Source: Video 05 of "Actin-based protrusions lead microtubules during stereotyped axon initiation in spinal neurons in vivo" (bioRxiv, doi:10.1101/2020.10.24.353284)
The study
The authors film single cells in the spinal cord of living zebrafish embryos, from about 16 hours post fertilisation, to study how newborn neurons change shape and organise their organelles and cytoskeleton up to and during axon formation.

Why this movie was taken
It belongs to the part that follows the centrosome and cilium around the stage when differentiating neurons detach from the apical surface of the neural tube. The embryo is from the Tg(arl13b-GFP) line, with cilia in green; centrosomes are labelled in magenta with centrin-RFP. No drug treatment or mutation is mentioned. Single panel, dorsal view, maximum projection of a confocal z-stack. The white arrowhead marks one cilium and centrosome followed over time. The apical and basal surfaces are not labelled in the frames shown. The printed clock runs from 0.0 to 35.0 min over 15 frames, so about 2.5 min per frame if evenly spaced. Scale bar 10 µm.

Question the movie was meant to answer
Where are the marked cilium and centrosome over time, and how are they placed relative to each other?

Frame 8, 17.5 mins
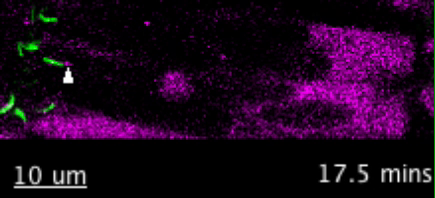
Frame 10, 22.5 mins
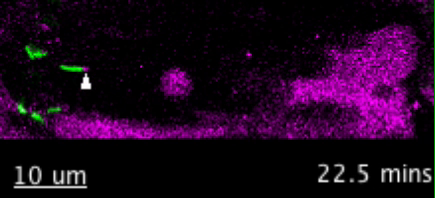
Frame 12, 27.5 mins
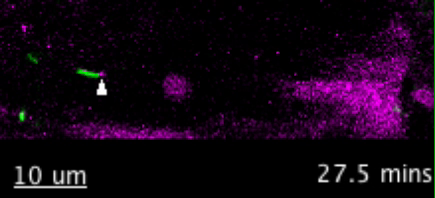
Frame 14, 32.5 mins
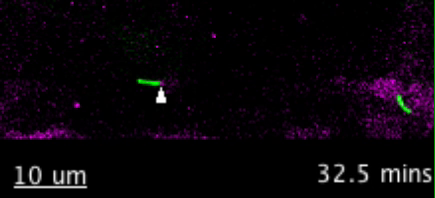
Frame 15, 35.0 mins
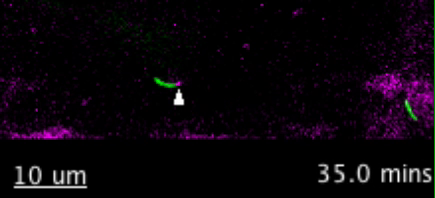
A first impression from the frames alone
Slow, stepwise creep turns into a fast run, then slows. Seen: up to 27.5 min the marked pair advances in small steps and pauses. It then moves about 4 µm basally in each of two successive frames and about 2.4 µm in the last. The round centrin-RFP body barely moves by 30 min, and the reference spots shift only about 0.6-1.2 µm per step afterwards, so most of the run is real. Inference: the change looks like a switch in mechanics, such as failure of an apical attachment followed by process shortening, or engagement of a sustained microtubule pull. Two nearly equal fast steps fit a simple recoil, which should decay at once, less well. Sampling at 2.5 min cannot exclude a short recoil inside the first step.

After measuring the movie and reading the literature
One centrosome-cilium pair speeds up while leaving
In one newborn zebrafish neuron the linked centrosome and cilium crept away from the apical side, covered roughly 7 to 8 micrometres in 5 minutes, then slowed, but the imaged depth changed at the same moment and nothing in the movie shows what caused it.

Newborn spinal neurons withdraw from the apical surface, bringing centrosome and cilium toward the cell body. The question was whether the pair in Video 05 switches from creeping to running. The decisive tests, 3D registration, membrane and junction markers, and a second cell, cannot be run on this single projected movie. What follows is one cell of one.

The late run is in the pixels. The last three raw steps are 3.85, 4.45 and 2.20 um, and both cilium ends agree. Relative to a basal cilium they are 3.7, 3.9 and 1.25 um; relative to the basal tissue mass 3.85, 3.1 and 1.8 um. With every landmark usable for them, the two fast steps exceed anything earlier (at most 1.4-1.9 um). Fig 2D prints the same cell in a different framing; measured by eye against its own landmarks, the steps are 3.9, 3.9 and 1.1 um.

The earlier part is less certain than first written. A raw 2.6 um step at 17.5-20 min breaks the description 'small steps'. Before it, net approach is about zero against the round body but 1.6 and 3.4 um against two other landmarks, so waiting and creeping cannot be told apart.

Several results count against a mechanical switch. All unmarked apical cilia vanish exactly at the fast step and tissue signal fades while the marked centrosome remains, so imaged depth changes. Fig 1B shows cells lying obliquely in depth, so a projection can hide motion and even constant 3D speed is not excluded. Against Fig 2D's drawn apical line the steps are 7.9, 3.1 and 0.8 um, which decay as a recoil would; about 4 um of the first is shared with the landmarks. In print, Fig 2A's cell moves at about 0.3-0.4 um/min and Fig 2C's cilium at most about 4 um per 10 min, neither showing such a run, though sampling is coarser. None of three other movies opened could test repetition.

The best account (about 0.5) is ordinary apical retraction with a real late speed-up in this cell; projection and depth change remain a strong rival (about 0.4). The cause is untested. The paper reports the joint movement and prints these frames, but I found no speed measurement. The nearest opened work, in chick, has constriction followed by basal centrosome translocation needing actomyosin and microtubules. What is left as new is a single finer-sampled speed profile with an intact cilium: an ordinary process, an intriguing but unrepeated detail.

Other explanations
1. Depth change or oblique path exaggerates the lateral speed change (about 0.4). For: apical cilia vanish between frames 12 and 13 and tissue signal fades; cells are oblique in depth (Fig 1B). Against: shared xy shifts cancel in landmark-relative steps and the run remains. Not excluded, as the landmarks may lie at other depths.

2. Centrosome and cilium carried inside a process that has not shortened. The paper says the centrosome can be retracted ahead of the process, and in chick it moves through a narrowed neck. Untestable without a membrane label; about 0.3 within the real-event case.

3. Elastic recoil. For: 7.9 / 3.1 / 0.8 um against the drawn apical line. Against: about 3.9 / 3.9 / 1.1-1.25 um against the basal cilium or figure landmarks, and departure about 7.5 min earlier. A recoil shorter than 2.5 min would be missed. About 0.2 within the real-event case.

4. Wrong pair linked across frames 12-13: under 0.03; same length, orientation and trailing cilium, no other candidate.

5. Lateral tissue drift alone: rejected for the fast run. For frames 1-8 it explains all, part or none of the creep depending on landmark.

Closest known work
Nearest: PMC5653239 (passages read), chick/mouse: apical membrane constricts first, then the centrosome moves basally (10 cells for that video), requiring actomyosin and microtubules. Same: late basal movement of the centrosome. Differs: abscission and cilium disassembly, 10-min frames. What is left as new here is only a 2.5-min-sampled speed change of an intact centrosome-cilium pair in one cell.

PMC4823885 (passages read), zebrafish retina: in two of six cells with a visible pre-detachment cilium, the cilium moved basally before apical retraction. Differs: retina, cilia often vanish; no speed profile in passages read.

PMC7252506 (passages read), chick: retained Arl13b particle travels at the tip of the withdrawing process. Differs: most ciliary membrane is shed.

PMC6584357 (passages read), zebrafish spinal cord: basal protrusions retract, then the apical process detaches (19 of 24 cells). Differs: no centrosome/cilium kinetics in passages read.

PMC5945229 (passages read), chick: up to 20 h attached before withdrawal.

PMC7892903 (opened; searches for speed, velocity, recoil and zebrafish found no match), delamination review. PMC7108746: abstract only. Das and Storey 2014, Wong 2012: seen as citations, not read.

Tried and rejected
Claim withdrawn on checking: that the pair does not approach the basal side before 17.5 min. It holds for the round body (about 0 um) but not the far-right patch (1.6 um) or basal mass (3.4 um). Claim narrowed: that Fig 2D's registration changes the shape of the run; it does against the drawn apical line only, while landmark-relative steps agree with the movie.
Bleaching as the reason neighbours vanish: rejected, the marked centrosome stays visible. Pure xy drift for the run: rejected. Centroid error: rejected. Apical cilium row as landmark: unstable, absent from frame 13. Round body after frame 13: faded, not used. Tip tracking in Videos 01 and 04: too noisy, not counted as a negative. Video 04 arrowheads jump late (frames 59-61), but a thin process still extends beyond the arrowhead, so not counted as a repeat.

